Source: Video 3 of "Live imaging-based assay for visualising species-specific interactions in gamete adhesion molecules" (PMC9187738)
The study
The authors express fertilisation proteins in cultured baby hamster kidney (BHK) cells, which are motile and do not spontaneously adhere or fuse, and film them to study how adhesion molecules behave in living cells. IZUMO1 is a sperm membrane protein; JUNO is its known partner on the egg.

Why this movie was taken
It tests a pair of different adhesion molecules carried by separate cells. Two batches of BHK cells were transfected separately, one with mouse IZUMO1 tagged at its C-terminus with Venus (green), the other with mouse JUNO tagged with mCherry just after the signal peptide (magenta), then mixed. Expression was switched on with mifepristone. Single panel, spinning-disk confocal, one frame every 6 min; the printed clock (h:min from start of observation) runs from 00:00 to 08:24. The scale bar is unlabelled here; it is 20 µm in the matching figure.

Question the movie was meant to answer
How are the tagged proteins distributed in the cells over time, and does this distribution change when green and magenta cells meet or separate?

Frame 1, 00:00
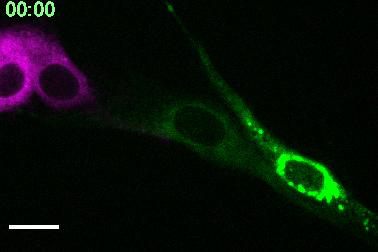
Two populations of fibroblast-like BHK cells are set to test whether a sperm-egg recognition pair can act between ordinary motile cells. In fertilisation, IZUMO1, a single-pass protein of the sperm membrane, binds JUNO, a GPI-anchored protein on the egg surface. Here each cell makes one partner, routes it through the ER and Golgi, and should display it on the plasma membrane, as other work with BHK cells found for both proteins (PMC9671554). If the two bind across a contact, diffusing molecules could become trapped there, so both markers would build up at the interface and thin out elsewhere.

At the start, much of the IZUMO1-Venus is still inside the cells. The strongest expresser, a spindle-shaped cell with a long thin process, holds it in a dense, clumpy ring around the nucleus and in scattered puncta, probably ER and Golgi plus transport or endolysosomal vesicles. Its neighbour expresses far less, with a faint nuclear rim and a diffuse haze. JUNO-mCherry fills the area around two dark nuclei, either two adjoining cells or one binucleate cell, without an obvious bright edge. The JUNO and weak IZUMO1 cells already overlap: a faint JUNO-bearing process runs some 35 µm along the IZUMO1 cell's lower margin almost to its nucleus, while that cell's thin extension reaches back beneath the JUNO cell. Neither protein is visibly concentrated along this border, so this is the baseline distribution.

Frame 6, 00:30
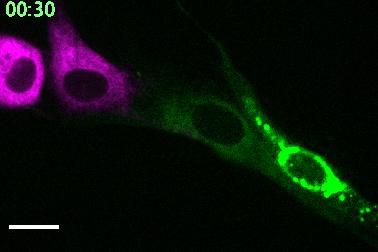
The nearer JUNO cell is migrating toward the weak IZUMO1 cell. Its front advances roughly 15 µm in half an hour, its nucleus follows, and from about 00:18 the leading margin becomes thin and irregular, as expected of an actin-driven lamellipodium. A dark gap opens behind it by 00:12, showing that the two JUNO nuclei belong to separate cells, not one binucleate cell. The two cells part without a bright seam or visible tethers, so JUNO on both sides shows no sign of holding them together.

The broad front advances over the weak IZUMO1 cell's thin extension, and the slender JUNO process still lies along that cell's lower margin, so half an hour of overlap has produced no clear band of either protein. A tiny IZUMO1-bearing speck at the front from about 00:24 is too small to call recruitment. JUNO still fills the cytoplasm, probably largely in ER, and the strong expresser keeps most IZUMO1 around its nucleus. Surface supply, true membrane contact or time for trapping may therefore be limiting.

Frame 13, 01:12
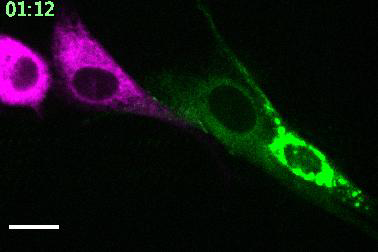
The JUNO cell draws its front out along the process that already lies against the weak IZUMO1 cell, so their overlap becomes one long shared border. Its broad, ragged margin narrows from about 00:48 into a taper continuous with that process, and from 01:00 a very faint extension runs on past the IZUMO1 nucleus. The JUNO nucleus advances only a few micrometres, so this is mainly protrusion, probably actin-driven.

Short streaks and specks brighter than either cell's nearby haze now lie along this border, clearest at 01:12, and appear to contain both markers. These may be the first small patches where IZUMO1 and JUNO trap each other, after at least an hour of overlap, but membrane folds or overlapping thin cell edges could look similar. There is still no continuous band, and neither cell is visibly depleted elsewhere.

Both JUNO cells brighten modestly, consistent with continuing induced synthesis. In the strong IZUMO1 cell, the process narrows to a thread and nearby puncta draw closer to the nucleus, yet most IZUMO1 remains intracellular.

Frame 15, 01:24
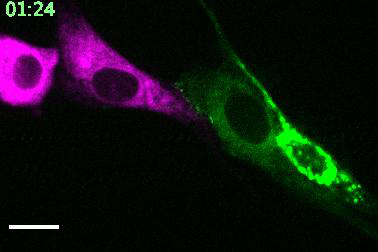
The JUNO cell and the weak IZUMO1 cell now move as a pair, and small co-labelled clusters line their shared border. The JUNO nucleus advances about 7 µm, mostly after 01:18, and the IZUMO1 nucleus shifts a similar distance the same way as its near edge draws back. The outer JUNO nucleus barely moves, so this is not stage drift. Pushing, traction or coincident migration could each explain the matched movement; adhesion is not yet proven.

The scattered streaks have become a beaded row spanning roughly 20 µm, and it travels with the border. That favours IZUMO1-JUNO complexes trapped at many small contacts over debris on the dish, though membrane folds remain possible. The row is still discontinuous and neither cell body is visibly depleted, so most protein is probably still intracellular.

The outer JUNO cell extends a blunt corner toward its JUNO neighbour, where no comparable clusters appear. In the strong IZUMO1 cell, the puncta at the base of its thin process are no longer distinct from the perinuclear mass.

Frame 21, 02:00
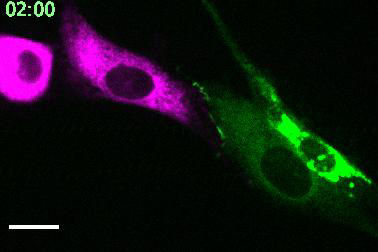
The IZUMO1-JUNO contact now survives while the two cell bodies move apart, stronger evidence for adhesion than the paired movement noted earlier. After about 01:30 the weak IZUMO1 cell's nucleus travels steadily away, roughly 25 µm in all, but the JUNO nucleus advances only about 5 µm. The shared border shifts far less than the IZUMO1 nucleus, so the IZUMO1 cell stretches out behind it. On the other side, JUNO-rich cytoplasm stops short of the border, leaving a thin, faintly labelled JUNO lamella to reach it.

The co-labelled clusters persist and partly consolidate: by 02:00 some form a nearly straight line about 10 µm long, below a still-beaded stretch. Trapped complexes may be merging or aligning under tension, though a border turned edge-on could also look sharper. Neither cell body is visibly depleted.

The outer JUNO cell withdraws its corner and rounds up. In the strong IZUMO1 cell, distal puncta become fewer and IZUMO1-rich material crosses the nuclear area, perhaps membrane folded over or into the nucleus.

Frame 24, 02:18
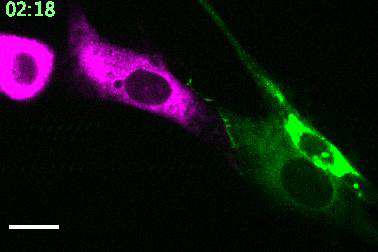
The IZUMO1-JUNO border is being remodelled as the IZUMO1 cell pulls away, and the JUNO cell has begun to follow. The weak IZUMO1 cell's nucleus advances about 9 µm and the JUNO nucleus 7-8 µm the same way, so the gap widens much more slowly than before.

The lower clusters travel with the border as a thin line and short streaks, some lying across it, as would fit membrane drawn out between attachment points. The upper clusters instead stay nearly in place and spread apart while the IZUMO1 cell's corner retreats. By 02:18 the outermost lie along the JUNO cell's margin, several micrometres from visible IZUMO1 cytoplasm. Unseen retraction fibres may still connect them, or IZUMO1-bearing membrane may have torn free and stayed on the JUNO cell; the frames cannot decide.

A JUNO-free round body about 3 µm across appears beside the JUNO nucleus from 02:06, perhaps a vacuole or nuclear bleb entering the focal plane. The strong IZUMO1 cell's perinuclear mass becomes more compact.

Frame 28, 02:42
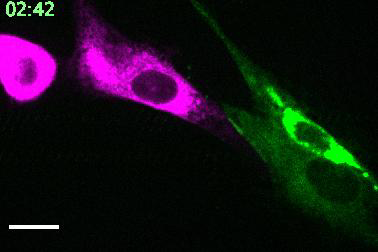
The JUNO cell still holds the rear of the weak IZUMO1 cell as that cell moves on, so both stretch between nucleus and contact. The IZUMO1 nucleus advances about 10 µm, sliding past the nearly stationary strong expresser, while the JUNO nucleus moves only 2-3 µm. The IZUMO1 cell's near corner hardly retreats, and the JUNO lamella extends into a taper along its flank.

By 02:30 the crosswise streaks are largely gone, and a thin oblique line remains along the border. Tension may be aligning the trapped complexes, but an edge-on membrane would look similar. The outlying clusters instead break into dots and dim, yet by 02:42 a dot or two still lies just outside visible JUNO cytoplasm and well away from the IZUMO1 cell. Dispersal after losing their partner membrane, internalisation, bleaching or focus loss could explain the dimming, while the survivors may be IZUMO1-bearing membrane shed at the contact or held on an unseen fibre. Both cell bodies still retain most of their signal.

IZUMO1-rich material leaves the strong cell's nuclear area by 02:30, favouring a transient fold. The round body beside the JUNO nucleus shrinks from view by 02:36.

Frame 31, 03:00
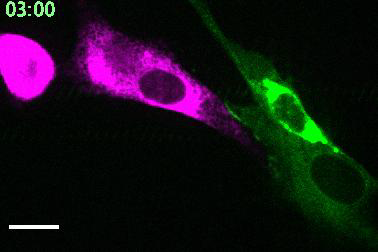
The IZUMO1-JUNO contact is spreading along the weak IZUMO1 cell's flank while that cell pauses. Its nucleus, which had been travelling steadily away, shifts only about 2 µm, and the JUNO nucleus gains about 3 µm, so the stretch between them stops growing. JUNO-bearing cytoplasm fills more of the taper, and from 02:54 faint specks appear farther along the IZUMO1 edge, near and just beyond the visible JUNO tip. They are probably new trapping sites under thin lamella, though membrane ruffles could look similar. The older line persists at the upper border, shorter and slightly bent, as if tension has eased.

The strong IZUMO1 cell is now migrating along its long process: its nucleus moves roughly 12 µm, a broad thin lamella opens at the process base, and the opposite tail follows with its bright puncta. It slides over or beside the weak cell without a lasting bright seam, so IZUMO1 on both sides shows no comparable clustering.

The outer JUNO cell's nuclear shadow fades, perhaps as it rounds and its nucleus leaves the focal plane.

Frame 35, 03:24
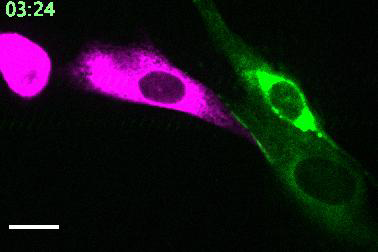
The scattered IZUMO1-JUNO contacts join into one long interface, supporting the idea that the specks along the flank were new trapping sites. The old upper line first breaks into beads, while by 03:18 a brighter co-labelled segment forms at the JUNO tip. By 03:24 a thin, nearly straight line runs about 25 µm along the weak IZUMO1 cell's edge, beyond visible JUNO cytoplasm. Membranes may be zipping together between attachment points as complexes diffuse in, although alignment of an edge-on border could contribute.

The weak cell's nucleus shifts about 5 µm back toward the JUNO cell, whose nucleus stays put, so increasing separation of the cell bodies cannot explain the straightening. The JUNO cell retracts its rear upper margin and its remaining cytoplasm brightens, probably through thickening, perhaps with continued synthesis. Neither protein is clearly depleted elsewhere.

The strong IZUMO1 cell migrates another 5 µm along its broadening process, still without a seam against its IZUMO1 neighbour.

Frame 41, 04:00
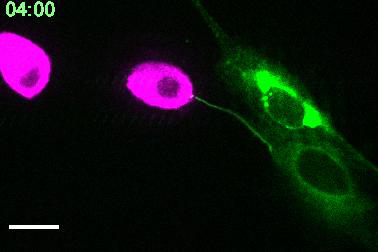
The IZUMO1-JUNO contact outlasts a sudden collapse of the JUNO cell. Until 03:54 the interface stays about 20-25 µm long and brightens, consistent with further trapping of complexes, while the JUNO cell gradually narrows. Within the next six minutes that cell withdraws both ends toward a nearly stationary nucleus, shrinking from roughly 70 to 26 µm long. Its nuclear profile roughly halves, as a spread nucleus would if the cell rounded up. Actomyosin contraction with loss of substrate adhesion is likely; early mitosis or stress is possible.

An IZUMO1-rich thread, roughly 40 µm long, now joins the two cells. It partly follows the former interface and ends at a tiny co-labelled spot on the JUNO cell, so IZUMO1-bearing membrane was probably drawn out while bound to JUNO. JUNO membrane may also lie within it, too faint to resolve. Its bends suggest slack or points held to the dish.

The weak IZUMO1 cell's nuclear rim brightens, probably ER IZUMO1. The strong expresser's migration stalls as its long process thins.

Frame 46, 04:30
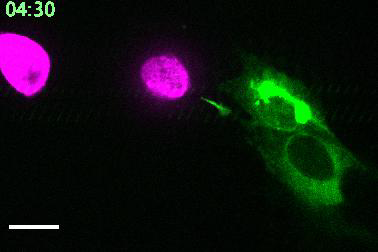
The JUNO cell carries a little IZUMO1 with it as it rounds up, while the IZUMO1-rich tether loosens. From 04:06 to 04:24 a distinct IZUMO1 spot, about 1 µm across, lies on or in the rounded JUNO cell, just inside the edge where the thread ended. Membrane torn from the IZUMO1 cell and kept by JUNO would look like this, as would internalised complexes or the end of a strand passing above; it fades from the optical section by 04:30.

By 04:06 a gap of about 6 µm separates the thread from the visible JUNO cell, yet the thread's near end then holds its position, perhaps through a faint JUNO-bearing retraction fibre or by sticking to the dish. At 04:18 the thread kinks and a gap appears near the weak IZUMO1 cell. Its visible part shortens toward the JUNO side, from nearly 40 µm to about 12 µm by 04:30, and becomes thicker and brighter. The strand may have broken and recoiled, or its outer part may have lifted out of focus.

The JUNO cell rounds further, to about 19 µm, and its nuclear shadow disappears by 04:06. Nuclear envelope breakdown at mitosis or a shift in focal plane could explain this. Its dimmer, mottled look at 04:30 leaves stress possible too. The strong IZUMO1 cell withdraws its long process by 04:12, and the weak one contracts, its nucleus shifting about 7 µm back.

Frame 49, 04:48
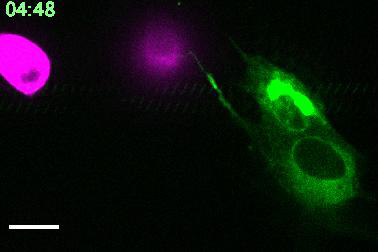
The JUNO cell is lifting off the dish while a membrane tether still links it to the weak IZUMO1 cell. Its sharp outline dissolves into haze from 04:36, while the outer JUNO cell and both IZUMO1 cells stay in focus, so this cell has probably rounded up above the focal plane. Mitotic rounding or stress-induced detachment could cause this.

At 04:36 the thread again runs faintly all the way to the weak cell, so the missing stretch was probably out of focus or too dim, although reattachment is possible. The JUNO cell drifts about 10 µm, and the thread's near end swings with it, reaching its blurred edge by 04:48 as a fine IZUMO1-bearing strand. This supports continued adhesion, perhaps through trapped IZUMO1-JUNO complexes at the tip, although JUNO within the strand cannot be separated from the cell's haze.

A small dot carrying both markers, which has lain outside the JUNO cell since the early contact came apart, moves about 9 µm the same way, so an unseen fibre may still join it to that cell, or both drift in the same flow. Meanwhile both IZUMO1 nuclei move about 4 µm away, helping to tighten the tether, and the strong expresser withdraws its near margin, leaving a thin retraction fibre.

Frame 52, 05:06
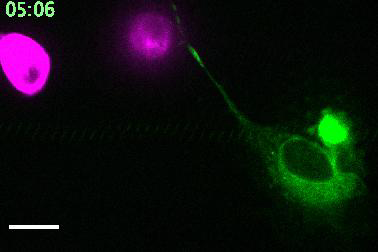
The IZUMO1-rich tether is being drawn out from a fixed root on the weak IZUMO1 cell. Its far end advances at least 20 µm, while a bright swelling along it moves only about 12 µm the same way, so the strand is stretching as well as shifting. The rounded JUNO cell drifts about 8 µm in a similar direction and comes partly back into focus, which fits it pulling on bound membrane. By 05:06 the strand runs past that cell's edge and out of view. At 05:00-05:06 a faint side strand also leaves it just beyond the swelling and points to the JUNO cell's blurred edge, so the JUNO cell may hold one branch while the main strand attaches higher on the same cell or to something outside the field.

The strong IZUMO1 cell first crowds against its neighbour's nucleus, then between 05:00 and 05:06 collapses into a compact mass about 12 µm wide with small surrounding blebs. Sudden contraction and detachment are likely, from stress or mitosis. No comparable IZUMO1-rich tether forms between the two IZUMO1 cells. The weak cell's nucleus shifts about 5 µm toward the tether.

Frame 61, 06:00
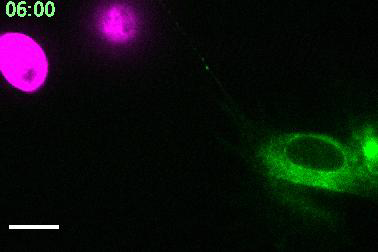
The IZUMO1-rich tether is pulled thinner and breaks up into beads, yet it stays straight and so is probably still held at its far end. Until 05:42 its bright swelling moves outward and separates into beads, as membrane can pearl in a taut strand with little cytoskeletal support; protein clusters or uneven membrane composition can also bead a nanotube (PMC7018976). By 05:48 the outer beads have left view, while a remaining bead slips about 5 µm back toward the weak IZUMO1 cell and roughly as far again by 06:00. A faint dotted strand still runs straight from the root, past this bead and out of view, so the bead is more likely sliding along the membrane than recoiling from a break, though a rupture beyond the field cannot be excluded.

The rounded JUNO cell drifts about 14 µm in all, leaving a visible gap of around 10 µm to the strand, so the tether's link to this cell is now less certain. About two hours after rounding it has not visibly divided, making stress or detachment likelier than mitosis.

The strong IZUMO1 cell remains contracted and shifts about 17 µm away. Its weak neighbour's body elongates in that direction, without visible IZUMO1 clustering between them.

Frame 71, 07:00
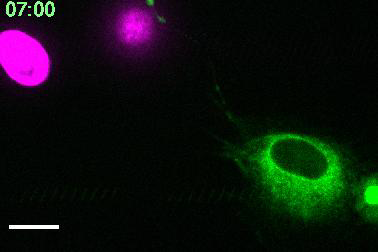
The IZUMO1-rich tether is still present and goes slack as its far end comes back beside the rounded JUNO cell. From about 06:18 a swelling returns along the strand, and by 06:42 it lies against the JUNO cell's blurred edge. From 06:24 the part near the weak IZUMO1 cell changes direction and bends, as a strand does when its tension eases. By 07:00 two IZUMO1-rich swellings sit at the JUNO cell's edge; retained IZUMO1-JUNO complexes could hold them there, but JUNO in them cannot be told from that cell's out-of-focus light. The middle of the strand is too faint to follow throughout, so it is unclear whether the link persisted out of focus or re-formed.

The weak IZUMO1 cell lets go of its side facing the strong expresser by about 06:42. Its nucleus shifts roughly 7 µm toward the tether, while its taut lower margin gives way to broader, spread cytoplasm. Fine fibres also appear beside the tether root. The strong expresser stays compact and moves about 18 µm, leaving a gap with no IZUMO1-rich tether, consistent with stable adhesion needing JUNO.

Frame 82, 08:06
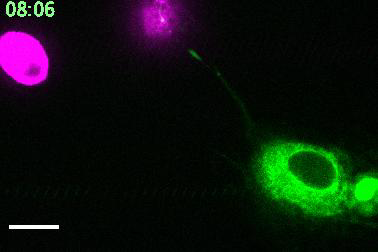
The IZUMO1-rich tether remains associated with the rounded JUNO cell, extending its survival to about four hours after that cell collapsed. The JUNO cell drifts about 15 µm toward the strand by 07:24, when a bright IZUMO1 patch lies over it. From 07:36 the strand visibly crosses the cell and continues to the weak IZUMO1 cell, so trapped IZUMO1-JUNO complexes probably still hold it there, though optical overlap could contribute. Between 07:54 and 08:06 the outer swelling slips about 8 µm toward the IZUMO1 cell while the JUNO cell barely moves. The link between them dwindles to faint scattered dots, yet bright IZUMO1 spots stay on the JUNO cell: the link may have thinned or broken, leaving IZUMO1-bearing membrane behind. The JUNO cell is too bright to show whether JUNO is concentrated under these spots.

The weak IZUMO1 cell loses most of its fine side fibres, and its nucleus shifts roughly 8 µm toward the strong expresser and narrows. Its perinuclear IZUMO1 brightens by about a fifth, through thickening as it contracts, continued synthesis or both. The two IZUMO1 cells come nearly into contact without a bright seam, again consistent with clustering requiring JUNO.

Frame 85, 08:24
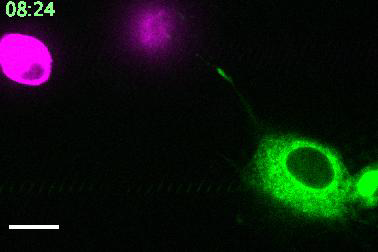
The weak IZUMO1 cell is probably reeling in its tether: the bright swelling moves steadily toward it, about 13 µm in 18 minutes, while the nucleus stays almost still. A smaller bead lies near the tether root at 08:12-08:18 and is gone by 08:24, perhaps absorbed into the cell. Membrane tension or actin-driven retraction could supply the pull.

A faint strand beyond the swelling still points toward the JUNO cell at 08:24, so the missing link need not have been a break; the swelling may be sliding along a very thin thread. The JUNO cell drifts about 5 µm and blurs. Its IZUMO1 spot dims but is still distinct at 08:18 and leaves a trace at 08:24, as retained IZUMO1-bearing membrane going out of focus would; a strand passing over the cell cannot be excluded.

The two IZUMO1 cells remain side by side without a bright seam. Overall, the movie shows local IZUMO1 enrichment at contacts, with JUNO clearest in the early clusters, followed by IZUMO1-rich membrane tethering on separation. Neither cell body is clearly depleted, probably because much of the protein remains intracellular.

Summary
IZUMO1 and JUNO, made by separate motile BHK cells, should reach each plasma membrane and bind where cells touch. At 00:00 most signal is intracellular, probably ER and Golgi, and a faint JUNO process already lies along a weakly expressing IZUMO1 cell without enrichment. The JUNO cell moves up along it, and small co-labelled clusters appear on their border by 01:12. They form a beaded row (01:24) that partly consolidates as the cell bodies move apart (02:00). New sites along the flank join into a line about 25 µm long (03:24), whose IZUMO1 rises from about two to three times the adjacent cytoplasm by 03:54, probably as diffusing molecules are trapped. At about 04:00 the JUNO cell contracts and rounds, leaving an IZUMO1-rich thread about 40 µm long between the cells and an IZUMO1 spot on itself (04:06-04:24). The thread stretches, beads, slackens and repeatedly fades from view, yet still points toward the JUNO cell at 08:24, by then shortening. The strong IZUMO1 expresser also contracts by 05:06. Contacts between cells expressing the same protein never gain a bright seam.

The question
Partly answered. Before enrichment, both proteins are mainly intracellular, without an obvious bright edge (00:00). At the contact, IZUMO1 becomes locally enriched, first as spots (01:12-02:00), then as a line (03:24-03:54). JUNO is enriched with it in the early clusters but is much less certain in the later line, and in the tether it cannot be told from signal seen in IZUMO1-only fibres. When the cells separate, the IZUMO1 enrichment does not simply disperse: it persists as a tether (04:00-08:24) and as spots on the JUNO cell (04:06-04:24, 07:24-08:18). Neither cell body is visibly depleted, probably because the intracellular pool masks the surface. The limits are one contacting pair, a JUNO cell that saturates and leaves focus, and no binding-defective control. A companion movie of another pair shows both proteins gathered at the contact and in filaments drawn out on separation. Same-protein contacts serve only as informal controls, so dependence on IZUMO1-JUNO binding is supported, not proven.

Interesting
1. IZUMO1-bearing membrane may transfer to the JUNO cell. Clusters left beyond IZUMO1 cytoplasm at 02:18 dwindle to a dot that can be followed to 04:48, and IZUMO1 spots sit on the rounded JUNO cell at 04:06-04:24 and 08:06. Companion movies show spots staying on a JUNO cell after filaments part, and IZUMO1 dots in a JUNO cell. Confidence is moderate, since unseen fibres or overlap could mimic this here. A membrane dye in the IZUMO1 cells, z-stacks and a binding-deficient IZUMO1 would test it.

2. The late line and tether are dominated by IZUMO1. Weak JUNO signal may be the reason, but JUNO is also reported to be lost from IZUMO1-rich interfaces between COS-7 cells and on eggs (PMC4660202). The tether beads (05:42) and later shortens toward its parent cell (08:06-08:24), like a membrane nanotube. Confidence is moderate for a tether, low for JUNO exclusion or missing cytoskeleton. Brighter JUNO tags, actin and membrane labels, and laser cutting to reveal tension would help.

3. The JUNO cell (04:00) and strong IZUMO1 cell (05:06) both round up without visible division, while the weak IZUMO1 cell's perinuclear signal rises about fivefold by 08:24, mostly after 04:00. Illumination or expression stress could explain the rounding; continued synthesis, with thickening, the brightening. Confidence is low. Lower light, untransfected neighbours, a viability dye, a chromatin marker and surface-only antibody labelling could separate these.

